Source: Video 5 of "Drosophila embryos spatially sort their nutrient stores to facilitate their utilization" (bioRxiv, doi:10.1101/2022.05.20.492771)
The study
The authors image three nutrient stores in Drosophila eggs and embryos, namely lipid droplets (neutral fat), yolk vesicles (protein) and glycogen granules, and ask where each is located as the early embryo develops. They compare wild type with mutants, including embryos lacking Jabba, an abundant protein on lipid droplets.

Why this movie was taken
It shows lipid droplets live in a Jabba mutant embryo (which allele is not stated), as a counterpart to a wild-type movie. The embryo was injected with BODIPY 493/503, a dye that labels lipid droplets, and is shown in inverted greyscale, so dark means more dye signal. No other store is labelled. Single panel, confocal, subcortical plane. The movie starts in stage 1-2 (less than 1 hour after fertilization), when the embryo is a syncytium, and covers 30 min at one frame per 30 s. No clock is printed. Scale bar 100 µm. Which end of the embryo is anterior is not stated.

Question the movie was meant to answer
Without Jabba, how are the lipid droplets arranged near the embryo surface, and how, if at all, do their arrangement and movement change over time?

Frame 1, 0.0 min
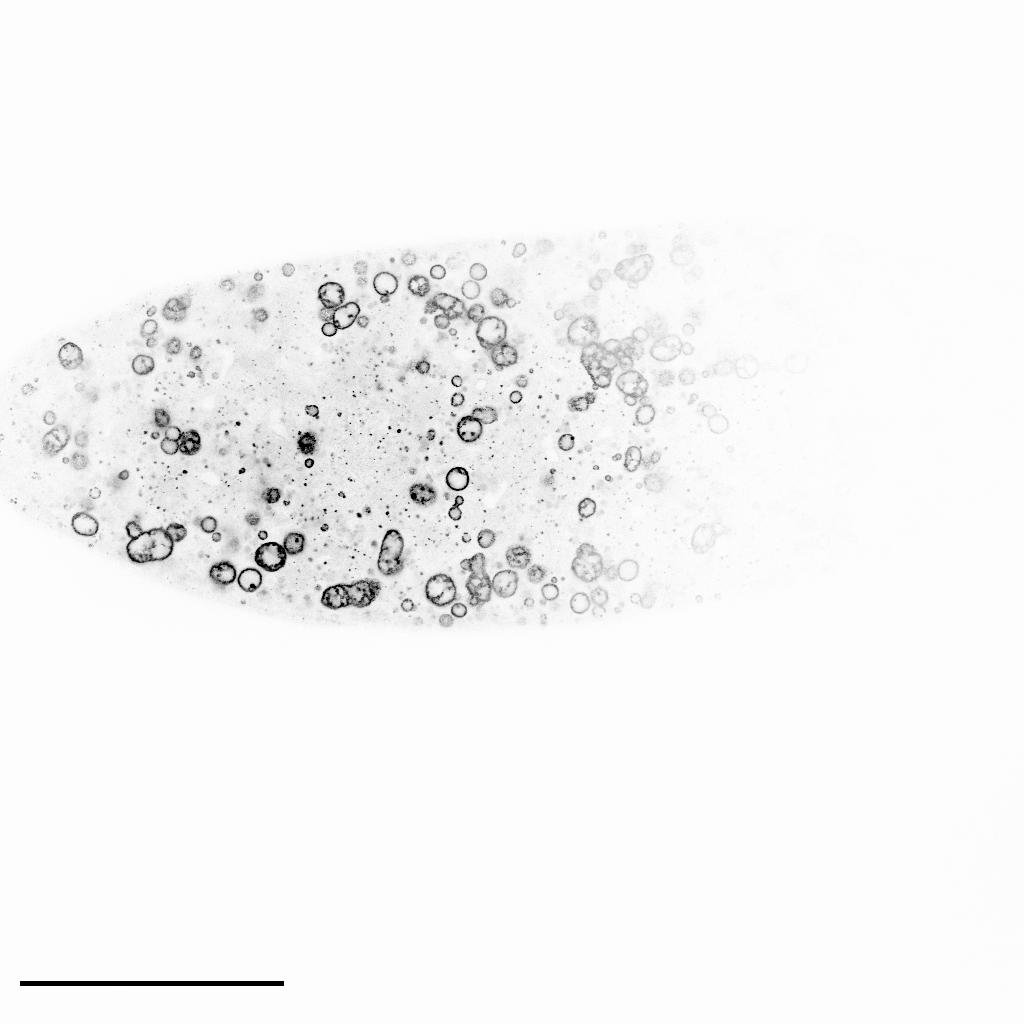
This is a fertilized Drosophila egg in its first hour, a syncytium in which nuclei divide in a shared cytoplasm that the mother stocked with fat, protein yolk and glycogen. Wild-type lipid droplets are roughly half a micrometre across and, in other work, spread as countless separate particles. Motors move them along microtubules, and in early cleavage cycles actomyosin-driven cytoplasmic flow also carries stores around. Jabba coats the droplets and anchors proteins such as histones there, so its loss could change what their surfaces stick to. The movie tests whether droplets lacking Jabba still disperse and move normally.

Already at the start, they do not look evenly dispersed. BODIPY outlines rings and mottled bodies, many 5–15 µm across and some fused-looking or in chains, with pale interiors; single small droplets lie scattered between them. A giant droplet should fill with dye, so the rims are probably many droplets packed around an unlabelled core. Glycogen granules or yolk vesicles are candidates, but this label cannot say which. The clusters are denser toward the flanks than in the middle of this subcortical plane. Signal fades toward the far end, probably through uneven dye spread or focus, so absence there is not informative. One frame cannot show movement.

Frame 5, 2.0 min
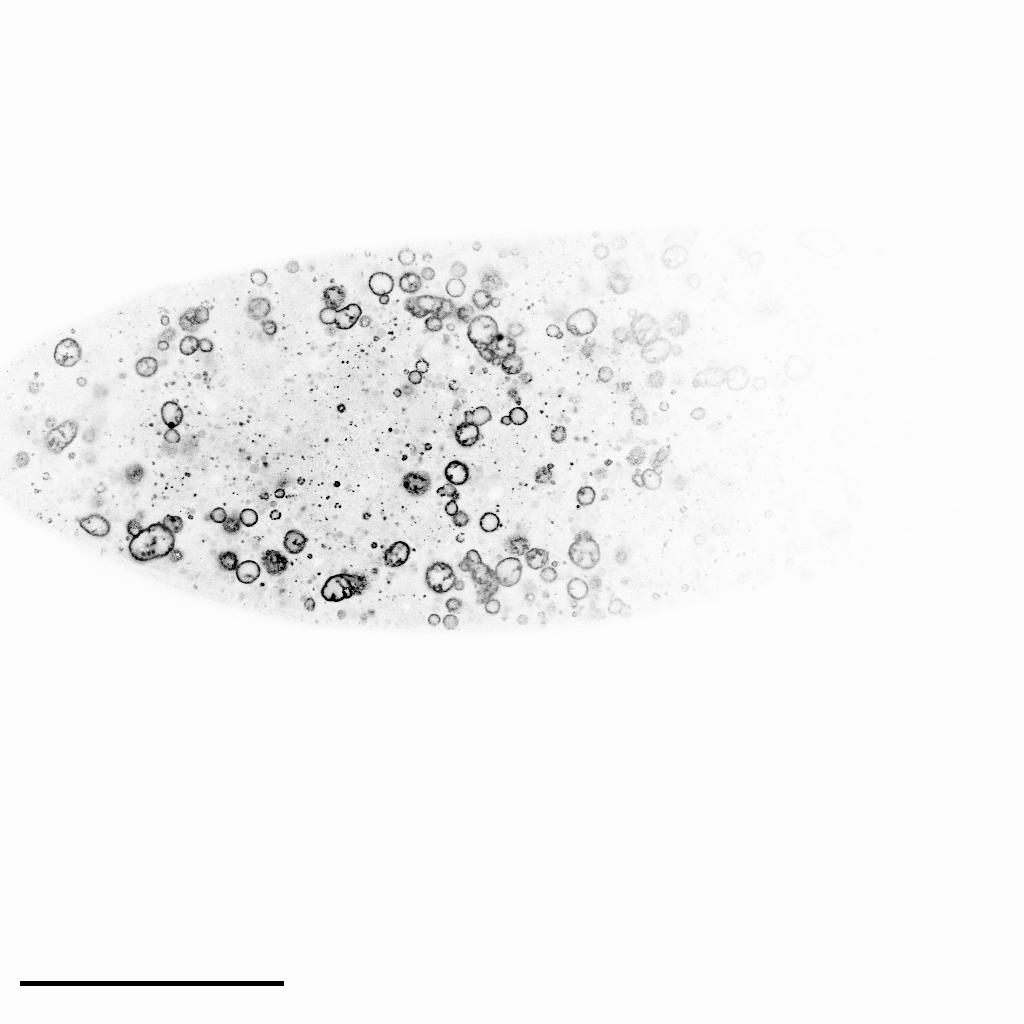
Over these two minutes the droplet-rimmed bodies hold together and creep rather than disperse. Most shift by less than about 5 µm, with no common direction, and chains and groups near the flanks stay attached, so droplets probably adhere to their cores and the bodies to each other. No strong directed stream appears here; slow cytoplasmic movement would suffice.

Several bodies also move or turn through the focal plane. On one flank, neighbouring bodies swap appearance within 30 s, the ring becoming mottled and the mottled one a ring, while a dark mottled cluster in the middle drops out of view. This fits one structure cut at different levels, grazing its surface or crossing its middle, and supports a droplet coat around an unlabelled core. Disappearance therefore need not mean breakup.

Small droplets remain scattered between the bodies, so not all are bound. They change position too much between 30 s frames to follow individually, leaving motor transport untested.

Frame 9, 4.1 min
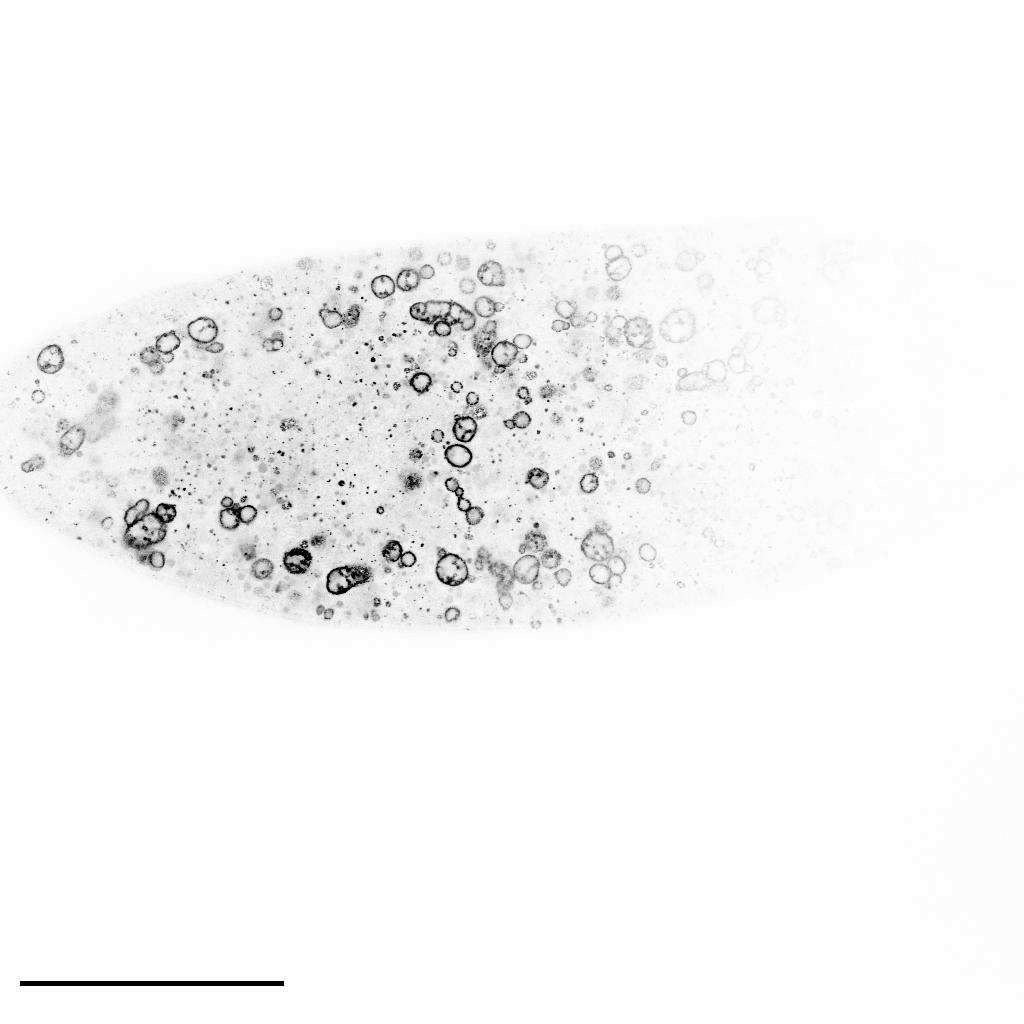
The shared cytoplasm is now carrying the droplet-rimmed bodies in locally coordinated drift. Along one flank, several neighbours move about 4–8 µm away from the visible pole over these two minutes, while a large body just poleward of them barely shifts. On the opposite flank, a body near the pole moves several micrometres toward it. The earlier note's lack of a common direction therefore no longer holds locally. A slow, uneven flow of about 2–4 µm/min would explain this, perhaps the actomyosin-driven kind, though neither cortex nor nuclei are labelled.

The bodies ride as units. A string of small rings near the middle stays linked, and two larger rings beside it come to nearly touch. That suggests flow can bring bodies into contact, but whether they stick is not shown yet.

Two mottled bodies become clear rings within 30 s, too fast for droplets to reassemble, which favours movement through the focal plane and strengthens the coated-core reading. Scattered droplets persist, with no obvious net release or capture.

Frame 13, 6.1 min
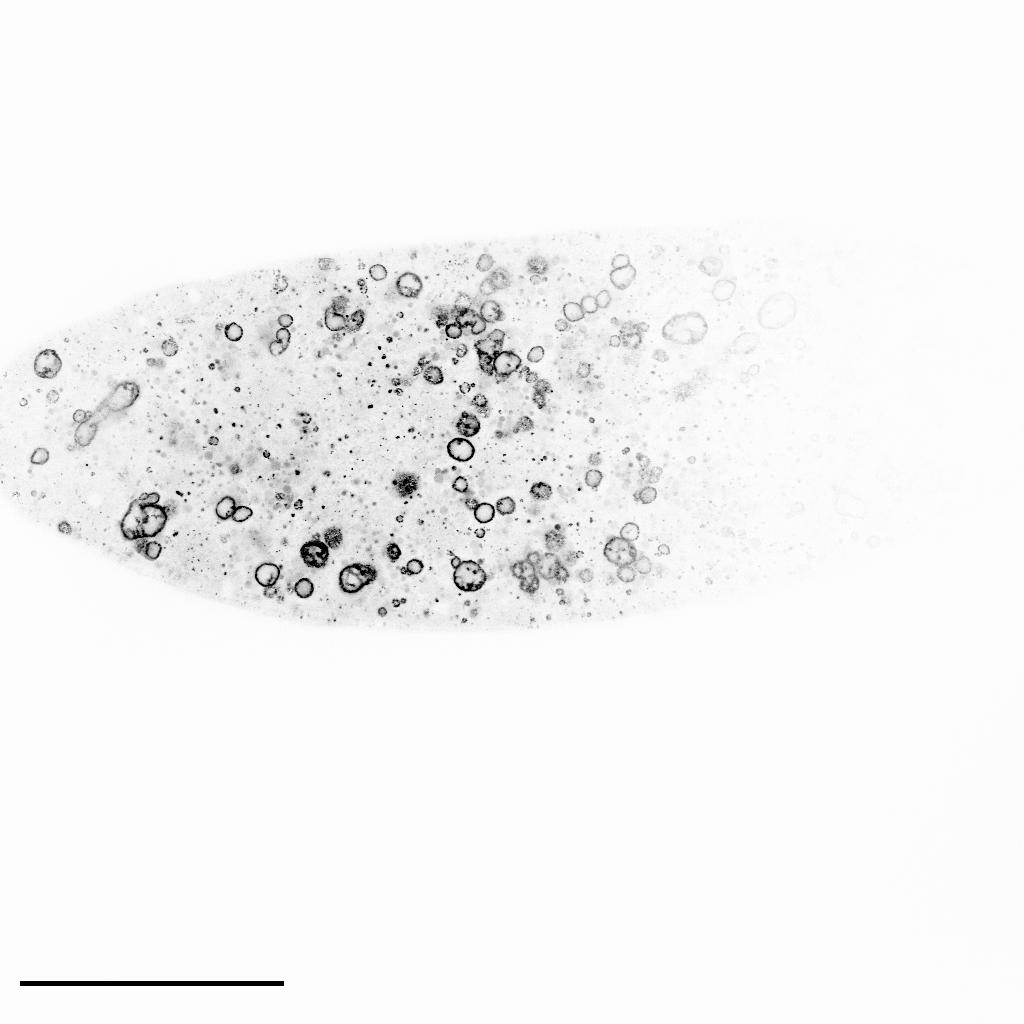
The slow cytoplasmic drift now involves both flanks, carrying the droplet-rimmed bodies away from the visible pole. On the flank with the darkest bodies, a row moves about 6–9 µm in two minutes, slightly faster than before; bodies on the other flank mostly move 2–5 µm, while the joined rings in the middle shift only 1–2 µm. Neighbours moving together at different speeds fit bulk flow better than individual motor transport, but its driver remains unseen.

Near the dark row, a body that is barely a blur at 4.1 min darkens into a mottled patch at 5.1–5.6 min, then becomes a clear ring by 6.1 min. This is the order expected if a sphere coated with droplets enters the focal plane, cap first. The elongated chain on the opposite flank turns mottled, so it too is probably tilting rather than breaking.

The string of small rings now shows a gap, but its end body has sharpened, so tilt or separation could explain it. Small droplets remain scattered, without visible dispersal of the coats.

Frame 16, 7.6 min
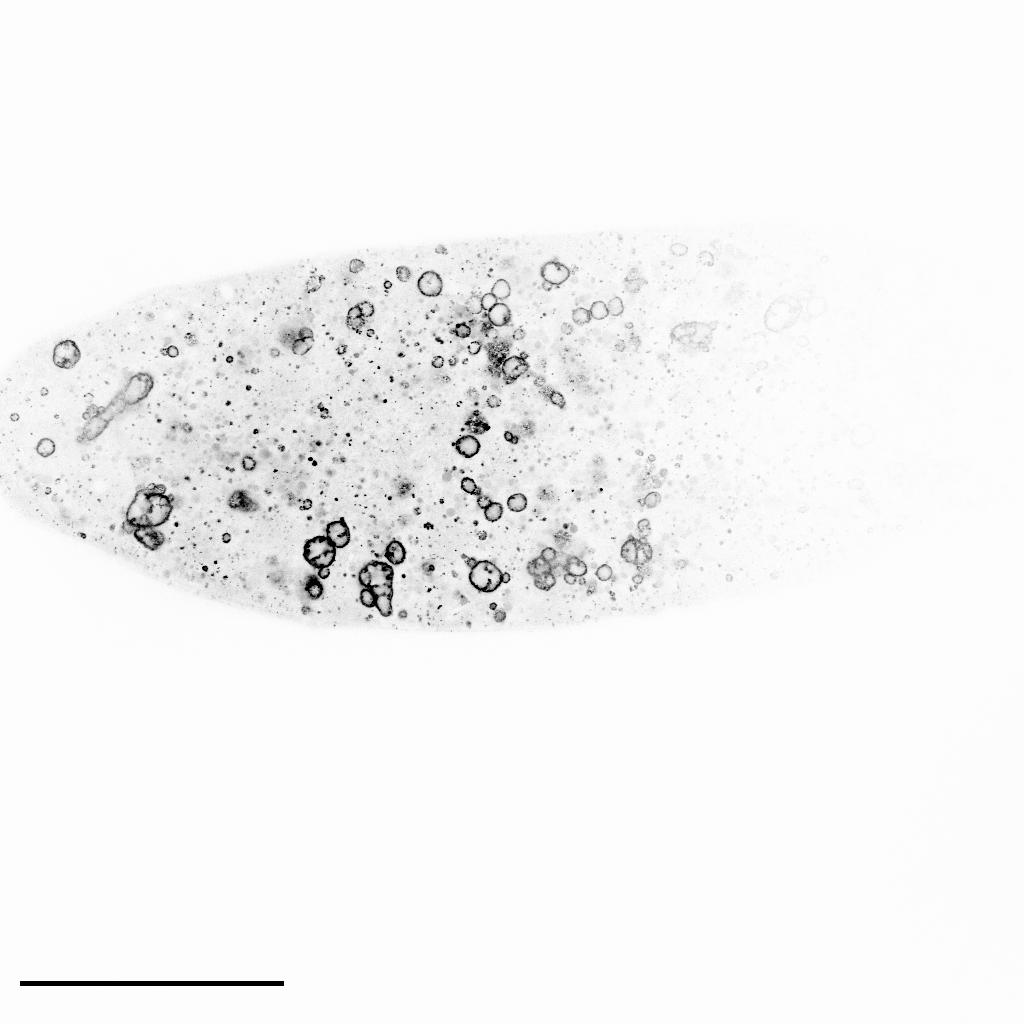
The near-surface cytoplasm now drifts away from the visible pole more quickly and more widely. Most droplet-rimmed bodies along both flanks travel about 4–8 µm in 1.5 min, accelerating through the interval, and a ring close to the pole on the flank opposite the darkest bodies has joined in. The large body that earlier barely shifted moves only about 1.5 µm along the embryo and about 4 µm toward the midline, and the darkest touching pair advances about 1.5 µm. Bodies near the midline move only about 3 µm. In other work, cortical contraction in early cycles draws cortex and adjacent cytoplasm from the poles toward mid-embryo, with return flow deeper (PMC10645513); the direction fits, but this single plane cannot show the return.

On the darkest flank, a large body advances and a mottled patch beside it resolves into several outlined lobes, while its neighbour changes from mottled to ring. These are probably multi-core aggregates rising or turning through focus, since fresh assembly would hardly be so quick.

In the midline string, a small body now fills the gap, favouring tilt over separation. Coats persist, and small droplets remain scattered with no clear gain or loss.

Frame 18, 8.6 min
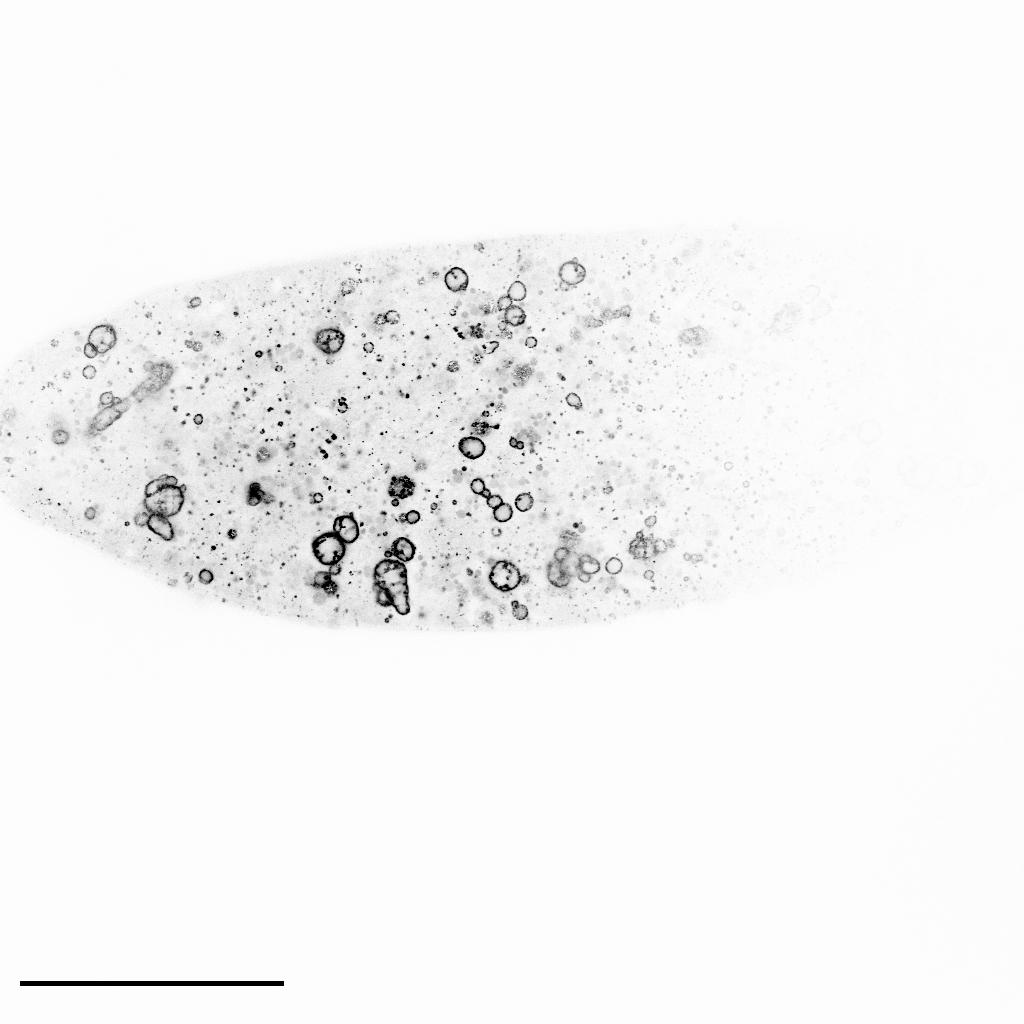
The surface flow has sped up and now runs fastest on the flank opposite the darkest bodies. There, droplet-rimmed bodies travel about 6–14 µm away from the visible pole in one minute, roughly double the previous pace, with one of those nearest the pole moving farthest. The darkest bodies cover 4–7 µm, while those near the midline shift only 1–4 µm. This steep shear fits bulk cytoplasmic flow, probably a strengthening phase of the cortical contraction proposed earlier, although no contraction is labelled.

The aggregates survive this faster flow: the touching dark pair and the midline string stay linked, so their attachments withstand the drift. A partly outlined body on the faster flank turns into a dark mottled cap, then a partitioned ring, while a blurred midline cluster sharpens into a mottled one, again fitting movement through focus. The lobed dark aggregate now has a simpler outline, but rotation could mimic fusion. The chain near the pole looks divided, which tilt could also explain. Small droplets remain scattered.

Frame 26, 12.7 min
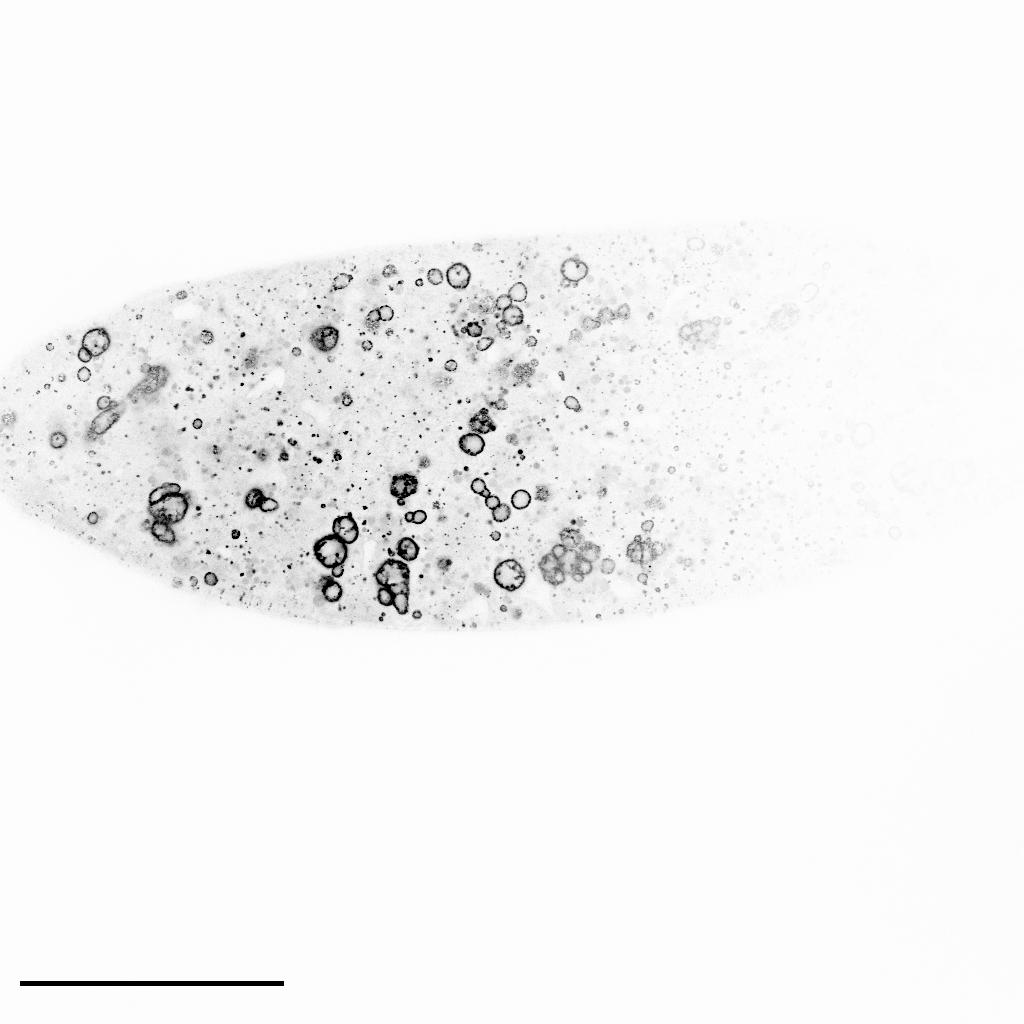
The surface flow has ended its fast phase. On the flank that ran fastest, droplet-rimmed bodies go about 1–3 µm further by 9.2 min, then creep back 2–3 µm toward the visible pole; the dark flank barely moves. A burst followed by rest and slight recoil fits a contraction that relaxes, as in cell-cycle-linked cortical contractions in other embryos, rather than a steady stream. One cycle cannot establish a rhythm.

With the cytoplasm nearly still, the bodies stay clustered, so flow is not what holds them together. The pair and the midline string remain linked. Beyond the large ring on the dark flank, a blurred cluster resolves into a grape-like group of rings, and a mottled body beneath the pair becomes a clear ring, probably by settling into focus. The large dark aggregate shows separate lobes again, favouring rotation over the fusion considered earlier.

Pale irregular gaps also appear in the cytoplasm, perhaps unlabelled stores excluding dye. Small droplets remain scattered.

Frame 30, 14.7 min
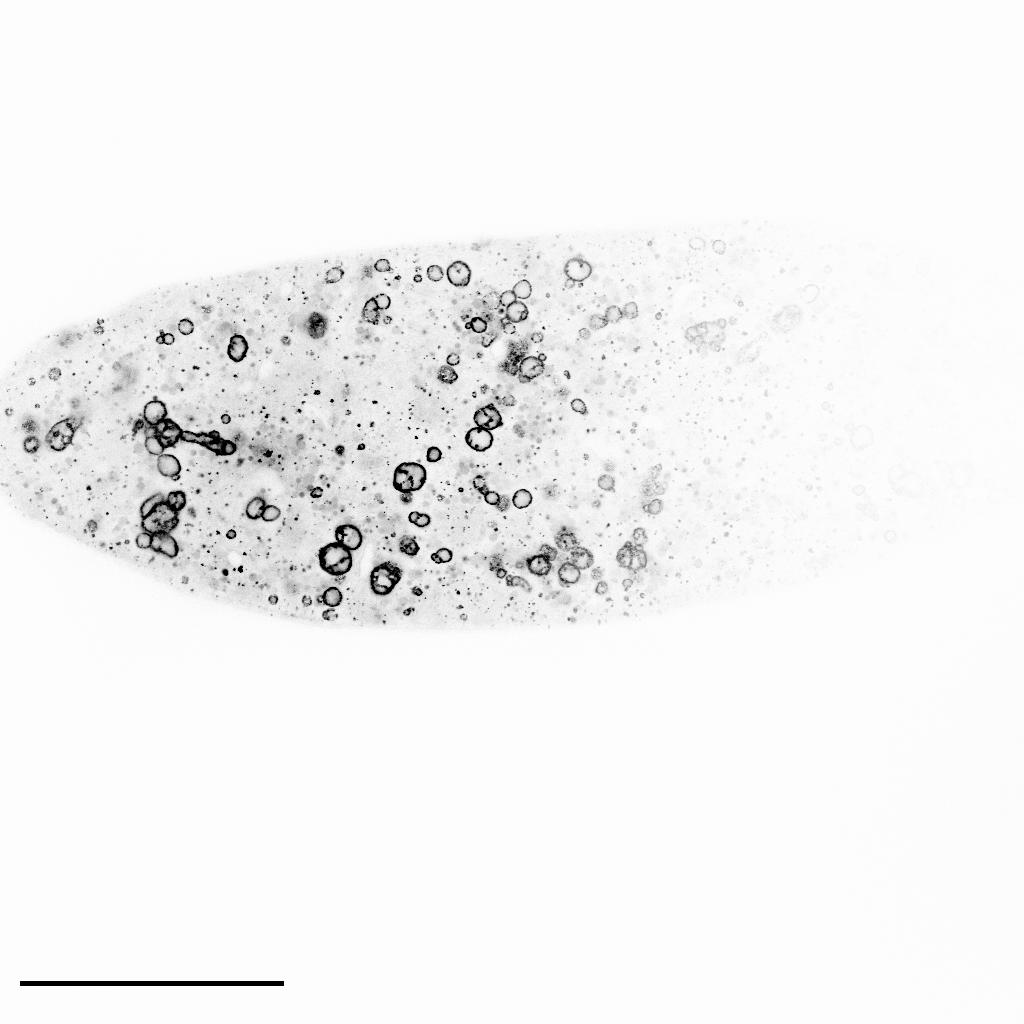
The near-surface flow has reversed close to the visible pole. Droplet-rimmed bodies there barely move until 13.7 min, then speed up toward the pole, several covering roughly 8–15 µm by 14.7 min. Bodies farther along the embryo shift only 2–5 µm, many the opposite way. So the slight creep read earlier as recoil may have been the start of a return flow.

Cytoplasm spreading apart at the surface must be replaced from below, and deep material does appear at the point of divergence. Near the pole at the midline, blurred shapes at 14.2 min sharpen within 30 s into a cluster of rings and a chain about 25 µm long. Such rapid appearance points to upwelling rather than assembly, and shows that deep cytoplasm holds large aggregates too. A phase of the cortical contraction cycle could drive this, though the cortex is unlabelled.

On the dark flank, the large ring turns mottled and then drops from view, probably sinking. Coats otherwise persist, and scattered droplets remain.

